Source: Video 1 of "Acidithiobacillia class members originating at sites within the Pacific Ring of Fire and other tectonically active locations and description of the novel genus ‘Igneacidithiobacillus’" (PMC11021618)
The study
The authors compare genomes, metagenome-assembled genomes and published habitat data of the proposed genus 'Igneacidithiobacillus', acidophilic sulfur-oxidizing bacteria mostly from geothermal or sulfide-rich sites. They also examine traits such as cell form, flagellar genes and surface polysaccharides.

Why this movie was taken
It belongs to the description of cell morphology and behaviour. It should show strain VAN18-1 of 'I. copahuensis', isolated from hot spring water in the Caviahue-Copahue Volcanic Complex, Argentina, grown in acidified mineral salt medium (pH 2.5) at 40°C with trace elements and 5 mM tetrathionate as energy source. No stain or fluorescent marker is mentioned. There is a single light-microscope view with pale grid lines; the paper does not describe the grid, the optics or the temperature during filming. The whole field is displaced between the first and last frames. Frame interval, duration and scale are not given.

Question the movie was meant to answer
Do the cells move on their own in liquid, and if so, how, and how many of them?

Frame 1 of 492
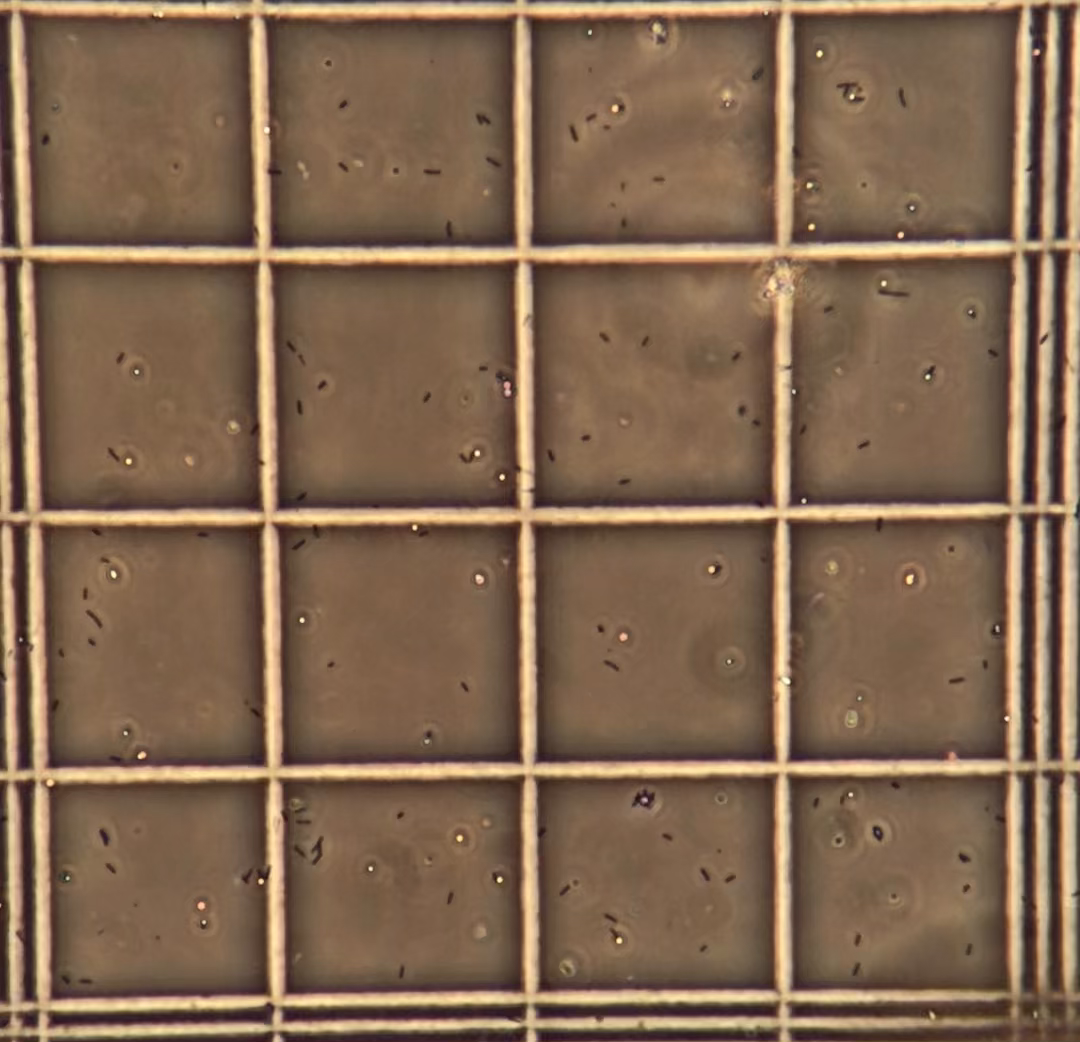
The system is a suspension of an acid-loving, sulfur-oxidizing bacterium, probably inside a counting chamber whose ruled grid gives a fixed reference for movement. Each cell oxidizes tetrathionate and passes the electrons down a respiratory chain, conserving energy as a proton gradient. In related acidithiobacilli, and in flagellated bacteria generally, that gradient can also turn flagella, which are too thin to see here. The test is whether cells travel by themselves: a swimmer should take a directed path independent of its neighbours, whereas Brownian motion gives small random jitter and fluid flow or stage movement carries everything nearby together.

At the start, the population is sparse and mostly dispersed, with short, straight, phase-dark rods lying singly at many orientations. A few lie end to end or in longer forms, possibly recently divided or dividing cells, and a few sit in small clumps. Many are sharp in the same plane as the grid, so they may have settled near the glass, while blurred, ringed objects lie at other depths. Bright round particles, some touching cells, may be elemental sulfur formed from tetrathionate, but nothing here identifies them. One still frame cannot tell swimmers from passive cells, so the motile fraction remains unknown.

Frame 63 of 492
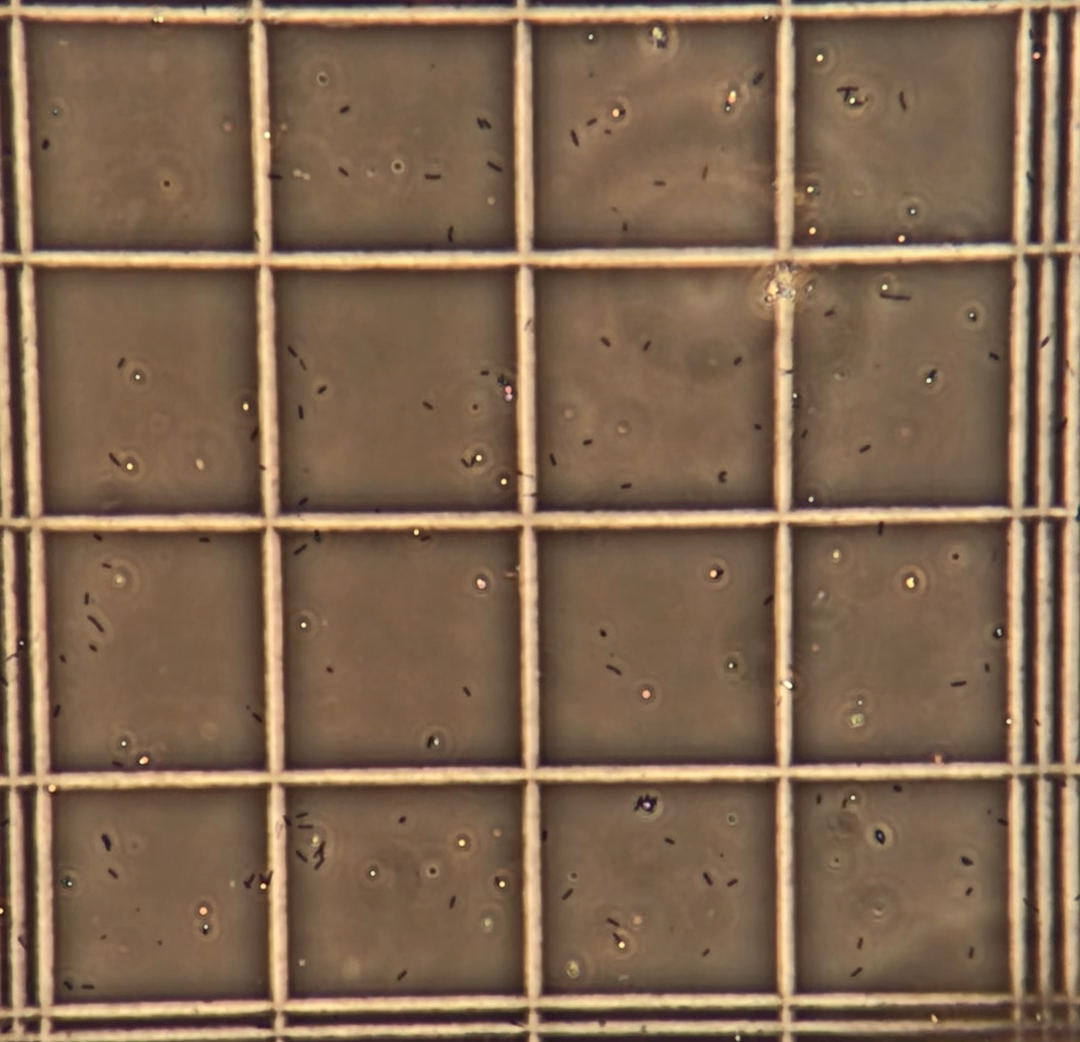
A few cells are already swimming, while the great majority, about a hundred rods, keep their place and angle relative to the grid, which supports the idea that they have settled on or near the glass. The slight shift they share is movement of the whole view. They may be stuck, have inactive flagella or lack them; their stillness does not say which.

The dark body near the fourth-column line in the second row, third column slips across that line, comes back lower down as a curved cell, and makes a small clockwise loop toward the lower grid line. In the square above, a rod comes away from the lower line and begins a clockwise arc of about five cell lengths. Two others run about fourteen cell lengths each, one down the third row's fourth column, one curving clockwise through the third row's first column. Steady runs on separate headings past fixed neighbours fit self-propulsion, and in a relative, Acidithiobacillus caldus, a single polar flagellum does this work [PMC6543871].

Two rods turn in place. The one in the second row, second column wavers both ways, as thermal rotation would do. The one low in the bottom row's second square instead completes about two full clockwise turns, almost without a break. Such persistence is not thermal; it looks like a cell tethered by a flagellum and spun by its own motor. Some round particles drift slowly too.

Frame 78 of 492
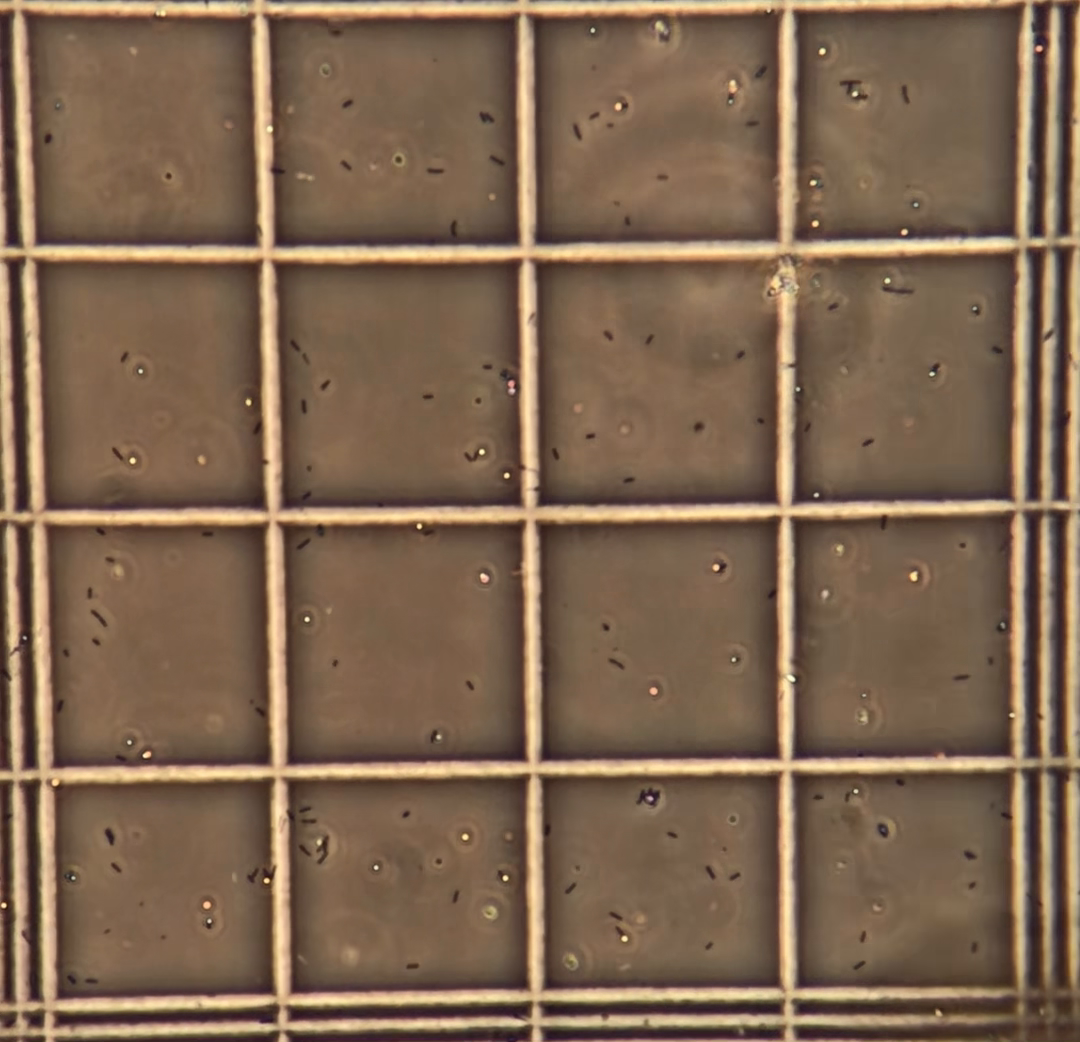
The curved cell keeps swimming. In the second row, third column it travels about four cell lengths away from the lower grid line in even steps, bending gently clockwise, while nearby rods stay fixed relative to the grid. Its changing outline suggests that it rolls as it goes; it may be one bent cell or a joined pair. Steady displacement past stationary neighbours fits flagellar swimming powered by the proton gradient.

In the square above, the lone rod rounds the top of its arc and covers about five cell lengths toward the fourth column, also turning clockwise. Another rod crosses close under the upper grid line of the top row's second square, by nearly six cell lengths. Three cells on different headings make one local stream an unlikely cause.

The rod in the second column turns back and forth nearly in place, which needs no propulsion, while the low bottom-row rod goes on rotating clockwise. Nearly all other sharp cells remain parked, so travel is confined to a small minority over this interval.

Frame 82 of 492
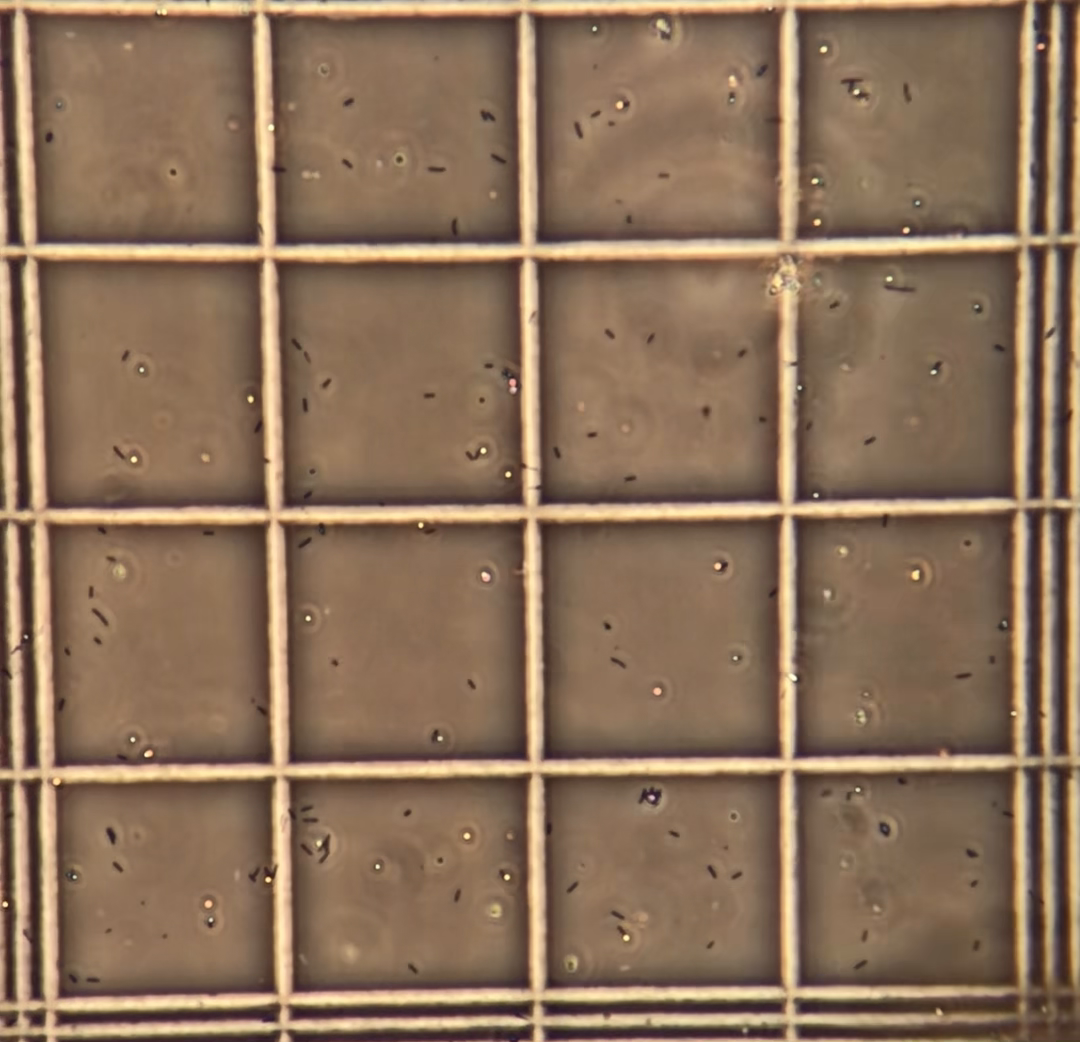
The curved cell keeps travelling at nearly the same pace, gaining about one more cell length away from the lower grid line while neighbouring rods hold their places. Its steady heading over this longer path is hard to explain by Brownian jitter. Blurred particles in the same square stay almost fixed, which weakens the local-flow explanation unless the cell lies at another depth. Its outline goes from compact to sideways to nearly lengthwise along its path, so the body turns or wobbles as it advances. A flagellum pushing a bent cell or joined pair could do this, but no flagellum is visible.

In the square above, the lone rod carries on along its arc by nearly two cell lengths, onto the right grid line, so it is the second clear swimmer. The rod low in the bottom row's second square turns about another quarter of a circle clockwise in place, continuing the one-way rotation that suggests a motor-driven tether. Nearly all other sharp cells remain parked, so travel still looks limited to very few.

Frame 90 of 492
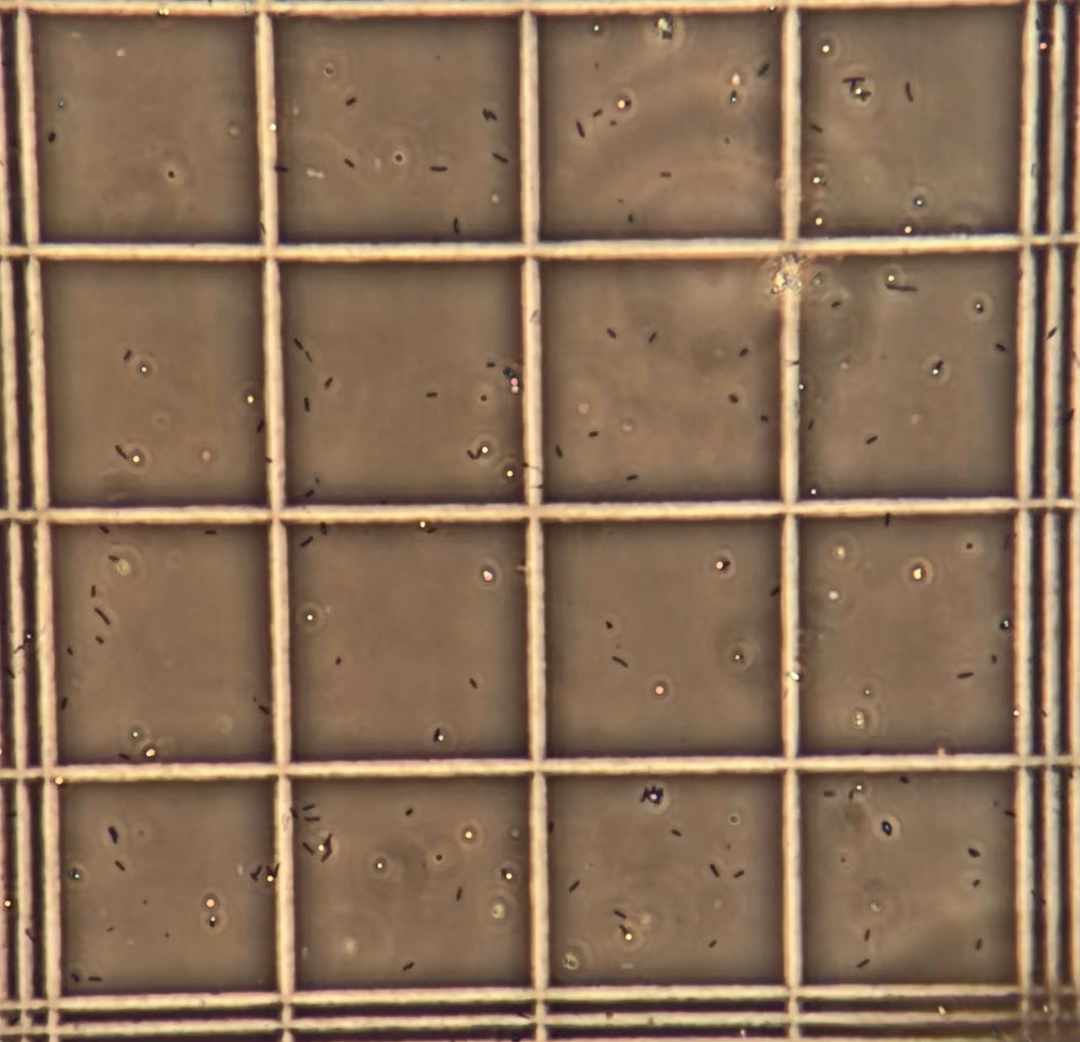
The first swimmer changes heading. The curved cell in the second row, third column gains about two more cell lengths, now mostly sideways toward the fourth column as well as away from the lower grid line, while nearby rods stay put. A curved track past fixed neighbours supports self-propulsion over a local stream. Its outline shortens, then straightens into an oblique rod, so the body is probably rolling or tilting as it steers. In other bacteria, counter-rotation of body and flagella near a surface bends swimming paths into circles [PMC4438609], but flagellar reorientation could also do this.

The second swimmer crosses the grid line: the rod from the square above moves over the line in even steps and now lies just beyond it in the fourth column, more than three cell lengths on, still curving clockwise.

The low rod in the bottom row's second square turns about a quarter of a circle further, again clockwise and without leaving, as a cell spun by its own tethered flagellum would. Nearly all others remain parked.

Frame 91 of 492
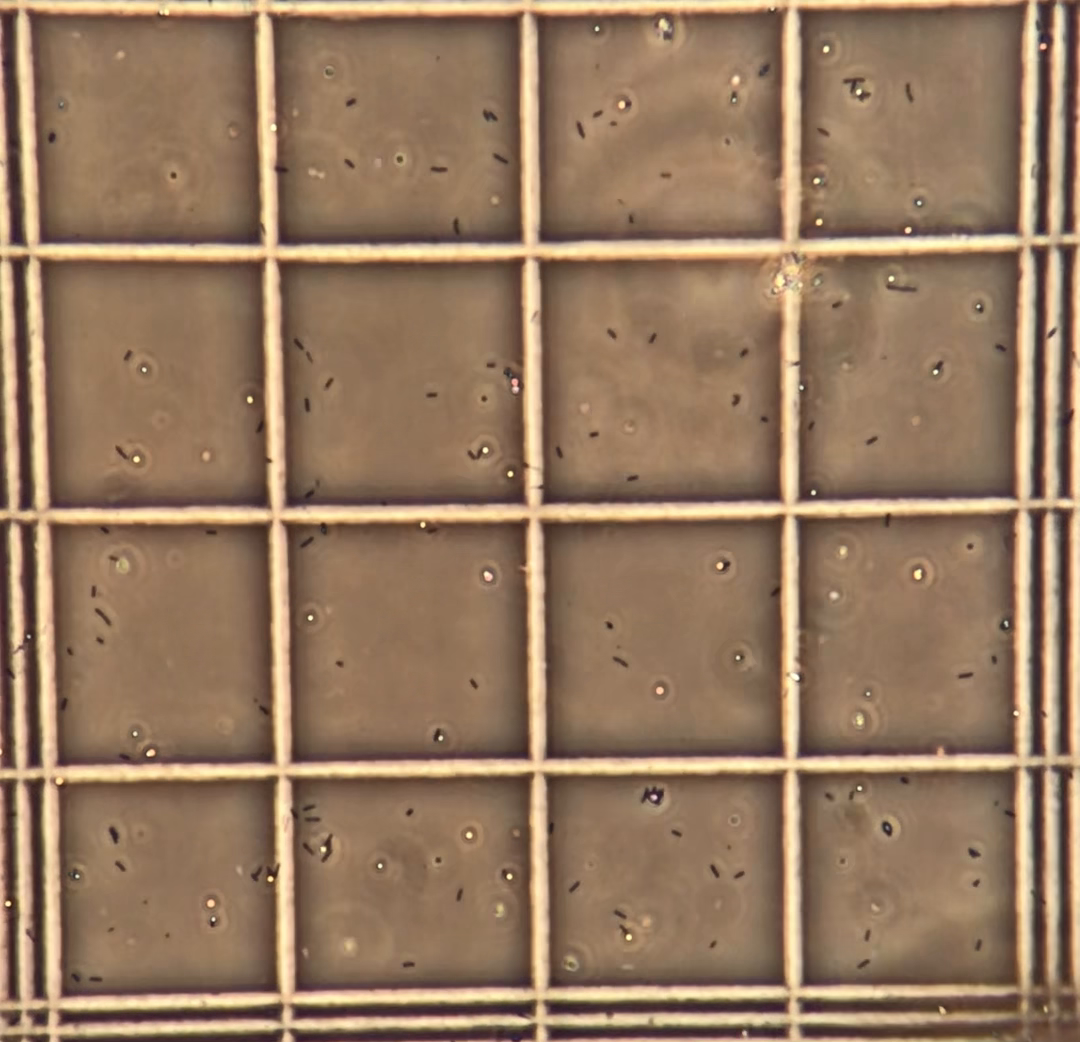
The second swimmer advances: the rod just beyond the grid line in the top row's fourth column moves roughly half a cell length in a single frame, roughly along its own long axis and farther from the line. The bright particles and parked cells beside it stay fixed, so a stream sweeping the area is unlikely. This fits propulsion by flagella, though none is visible.

The first swimmer barely advances, by no more than about a quarter of a cell length, but its straight-looking outline becomes bent again. Such a quick return suggests a stiff, curved cell or joined pair rolling to show different sides, rather than a body that straightened.

The low rod in the bottom row's second square swings toward horizontal in place, one more step of its clockwise rotation. Nearly all other sharp cells remain parked.

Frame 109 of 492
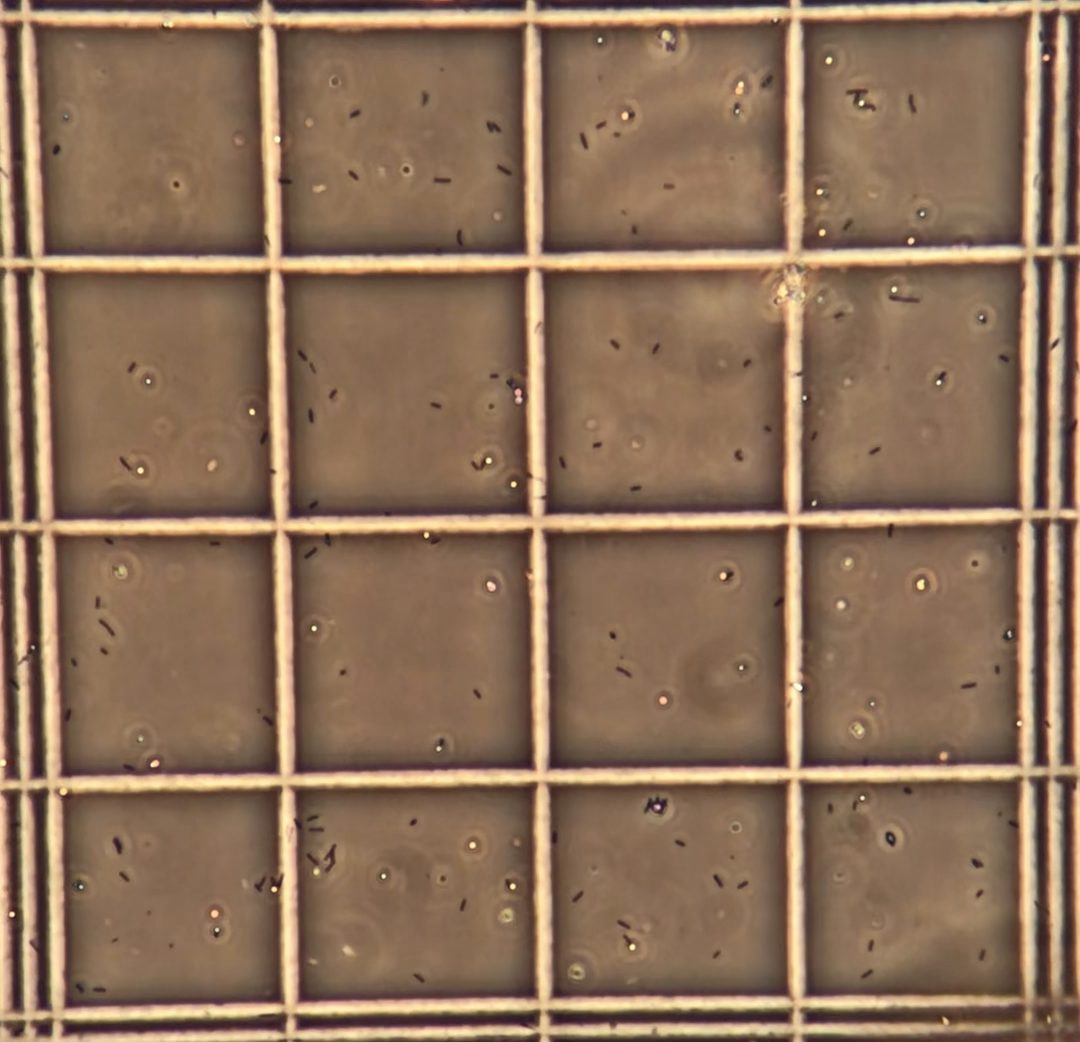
The first swimmer turns back. The curved cell in the second row, third column first drifts a little farther toward the fourth column, close to a parked cell, then heads toward the lower grid line, ending nearly four cell lengths nearer to it while its neighbours hold their places. Neither a steady stream nor simple settling would carry one cell out and back, so self-propulsion is the best reading. Its path bends in one sense throughout, which favours the circling that flagellated bacteria often show near surfaces over a motor reversal.

The second swimmer stays in one continuous track. It curves on clockwise for more than seven cell lengths, from beside the top row's grid line to the lower part of the same square, as part of a circle much wider than the first. A third rod swims in across the upper line of the top row's second square and runs straight down at about two-thirds of a cell length per frame, some three times the first swimmer's pace.

The low rod in the bottom row turns another half circle clockwise around its anchored spot. Nearly all others remain parked.

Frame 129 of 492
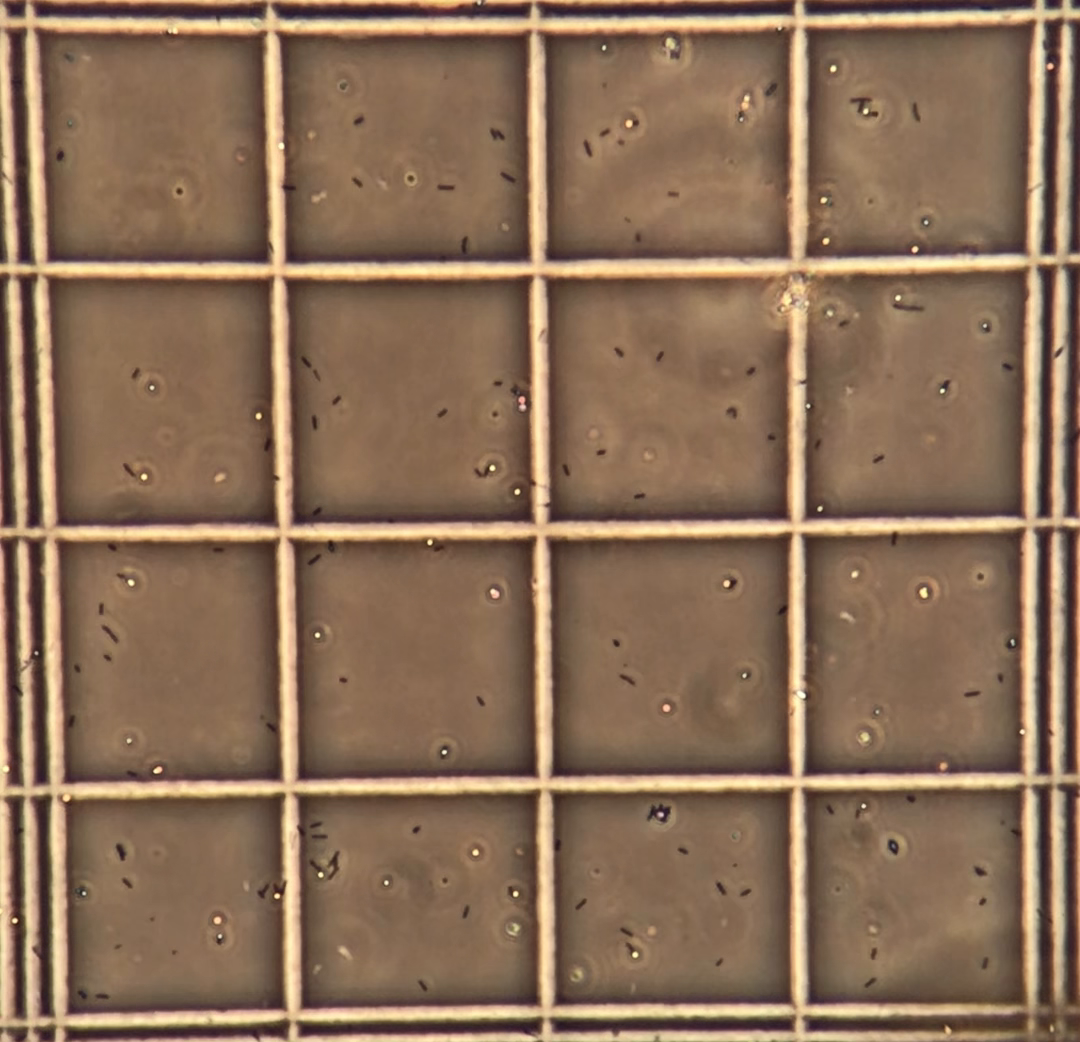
The first swimmer closes another loop, so its path is circling rather than a single reversal. The curved cell in the second row, third column moves away from the fourth column, turns away from the lower grid line, then bends back toward the fourth column, always turning clockwise in this view while its neighbours stay fixed. In other flagellated bacteria, the body and flagellum counter-rotate, and drag against a nearby surface bends the run into a circle [PMC4438609]. That is probably happening here, although the bent body could add to the turning. A local eddy could also draw a loop, but the parked cells and the blurred particles close by do not circle with it.

The second swimmer goes on around its wider clockwise circle, leaving the top row's fourth column over the junction of grid lines. The fast rod in the top row's second square crosses the whole square, about twelve cell lengths, bending slightly clockwise before it reaches the lower line. The second-row rod now turns about a third of a circle in one sense without travelling, while the low bottom-row rod slows almost to a stop. Most others stay parked.

